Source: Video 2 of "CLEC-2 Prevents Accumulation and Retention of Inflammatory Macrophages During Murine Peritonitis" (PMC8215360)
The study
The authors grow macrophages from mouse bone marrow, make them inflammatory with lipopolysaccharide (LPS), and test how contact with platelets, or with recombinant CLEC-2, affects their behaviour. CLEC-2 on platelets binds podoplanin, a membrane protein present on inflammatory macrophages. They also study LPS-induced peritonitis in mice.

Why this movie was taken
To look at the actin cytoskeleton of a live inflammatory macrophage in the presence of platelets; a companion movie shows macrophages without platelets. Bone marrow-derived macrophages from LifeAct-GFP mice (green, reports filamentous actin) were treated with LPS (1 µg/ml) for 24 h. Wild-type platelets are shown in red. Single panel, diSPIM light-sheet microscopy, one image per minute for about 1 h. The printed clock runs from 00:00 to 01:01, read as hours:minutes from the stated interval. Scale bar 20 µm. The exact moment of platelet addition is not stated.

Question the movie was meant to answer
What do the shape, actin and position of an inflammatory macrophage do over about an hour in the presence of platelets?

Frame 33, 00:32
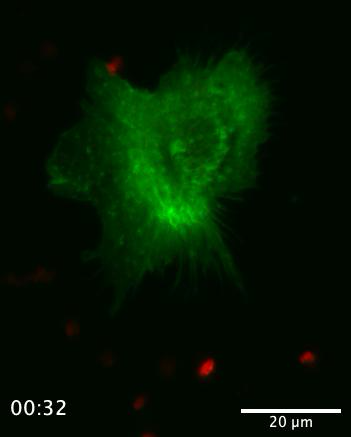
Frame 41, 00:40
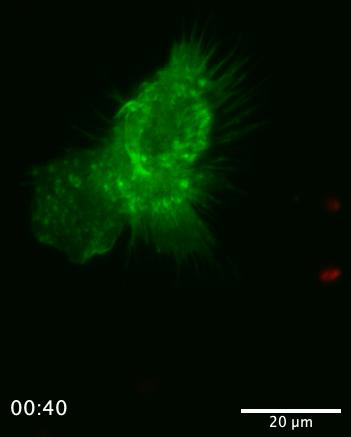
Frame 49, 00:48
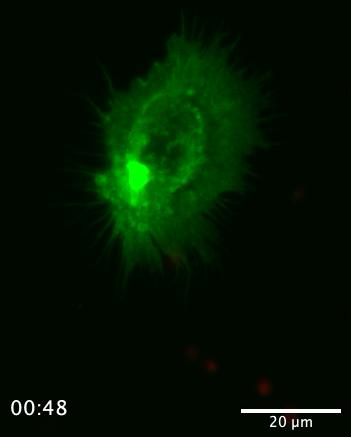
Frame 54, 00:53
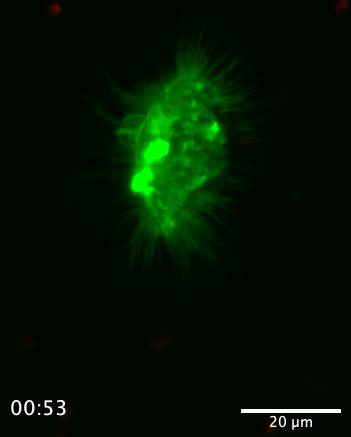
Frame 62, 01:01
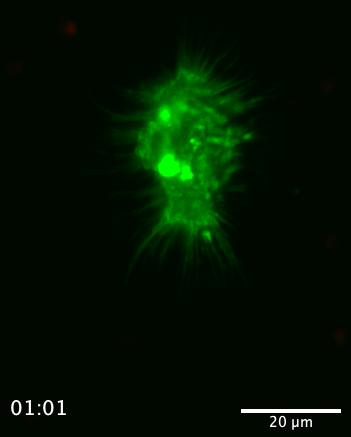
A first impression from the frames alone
Two facing actin arcs give way to one very dense LifeAct focus that outlives the lamella, splits and regroups. Seen: the oval LifeAct rim around the body shows paired arcs beside the lamella at 00:41. By 00:43 a focus about 4 µm wide sits at the lamella's base, with curved bands beside it and, by 00:45, bundles running into it. The lamella is still out when the focus appears, so the focus is not simply the stump of a collapsed protrusion, unlike most earlier dense patches. It is later drawn into bands, is two bodies by 00:53, then one dominant focus, then unequal clusters. Inference: the arcs could be the lips of a large dorsal fold closing like a zip, with the focus at the closure site, or a contractile actomyosin node pulling in the lamella. CLEC-2 engagement of podoplanin could alter such a cortex through ERM proteins, but no platelet is visible there and signalling is not measured. The background does not predict this structure.

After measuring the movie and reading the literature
Late bright actin clump in a contracting macrophage
In the one macrophage filmed with platelets, a dense clump of actin forms before a broad protrusion is pulled in and remains after it, but the one macrophage filmed without platelets has dense actin patches in most frames, so nothing here ties the clump to platelets, and how it forms is untested.

What cannot be tested comes first. There is one macrophage with platelets and one without, shown as maximum projections, with no membrane, myosin or CLEC-2 readout. Cause and mechanism are therefore open.

The clump itself is real. Two curved actin bands flank the cell body in frame 42, a spot appears at the base of the lamella in frame 43, and by frame 44 it is denser than anything in the first 42 frames: a ratio of 4 or more to the cell median in 6 of frames 43-50 and in none of 42 before. The lamella is then at its largest and is gone by frame 49, so the clump precedes its withdrawal, though it also grows while the lamella is drawn in. It is one body until frame 53 and two in frame 54, and is followed by overlap to frame 59. The claim that the bands close into the clump is not resolved: the nearest band points are 3.4 and 4.2 um away one minute earlier, and the inner band is still there afterwards. The late 'regrouping' has breaks in lineage.

The platelet-free movie weakens any platelet reading. With the same whole-cell threshold, that cell has a dense patch in 54 of 62 frames and reaches a ratio of 4 in 22 of 62, with splitting and merging. Its patches are smaller and less steady per minute, which counts against calling them the same thing, but its runs of overlapping patches are about as long. The platelet-free cell in the paper's electron micrograph has a knot of upright folds, and LPS macrophages in another light-sheet study carry ruffle patches that migrate over the dorsal surface. I infer a gathered cluster of folds in a contracting cell, at about 55%.

A contractile node is the main rival: bundles radiate from the clump, the cell loses 40% of its area and it blebs. A platelet that was engulfed and faded cannot be excluded, though no red signal is seen at the clump. In reticular fibroblasts CLEC-2 lowers contractility, which does not favour a CLEC-2-driven node.

One contrast deserves a proper count: deep patches in 0 of 19 early frames when platelets were many, against 56 of 62 without platelets. The lag after platelets became few, the fading dye and single cells keep it a guess. The paper reports only that remodelling falls after platelets are engulfed.

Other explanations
Contractile actomyosin node, about 22%. For: radiating bundles in frames 45-46, onset before lamella withdrawal, 40% area loss, blebs in frames 54-59, steadier than control patches. Against: no myosin or flow data; similar density in the control without contraction; in reticular fibroblasts CLEC-2 lowers podoplanin-driven contractility, though podoplanin excess there gives rounding and blebs.
Light damage or late decline, about 12%. For: blebs and shrinkage after about 50 min; deep-red membrane dye and 640 nm light. Against: GFP loss about 37% here and 33% in the control, where the cell does not shrink; but the control has no dyed platelets, so dye damage is untested.
Actin around an engulfed platelet, about 9%. For: red bodies overlie or lie in the cell in frames 5-24, and the dye signal falls (median platelet peak 255 to 31 by frame 26), so a faded one cannot be excluded. Against: red at the focus 2-6 grey levels in frames 43-62, no blob there while platelets outside are still seen, patches in the control without platelets.
Projection, display or compression artefact, about 2%.

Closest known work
Nearest, PMC8355319 (opened): lattice light-sheet; after 24 h LPS, regional ruffle patches migrate over the dorsal surface of fetal liver macrophages; BMDM make large sheet-like ruffles. Same: LPS, light-sheet, mobile patches. Differs: membrane and PI3K probes, no platelets, no contraction. Left as new: only that one compact focus precedes lamella withdrawal in one contracting BMDM.
PMC8215360 (source, opened): Video 1 and Fig 2G show dense patches or folds without platelets, unremarked.
PMC8325952 (opened): CLEC-2 inhibits podoplanin-driven contractility in reticular fibroblasts; podoplanin excess rounds and blebs them. Other cell type; sign opposite to a CLEC-2-driven node.
PMC9792514 (opened): Fc-CLEC-2 rounds podocytes with F-actin loss, no dense focus.
PMC8042924, PMC5481797 (abstract openings only): Rac1-made dorsal ruffles; collapse of circular dorsal ruffles.

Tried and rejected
First control measurement used the wrong bar length; recomputed. My first report gave control patches as 61 of 62 frames from a boxed region at 2.5x; the matched whole-cell 3x count is 54 of 62. I had also stressed that the focus was far steadier than earlier patches; it is, but run lengths do not separate it from the control. Platelet at the focus: none seen. Zipping: ridge tracing does not resolve it. Light dose alone: GFP loss alike, no shrinkage in the control. Searches found no closer match by title or opening.

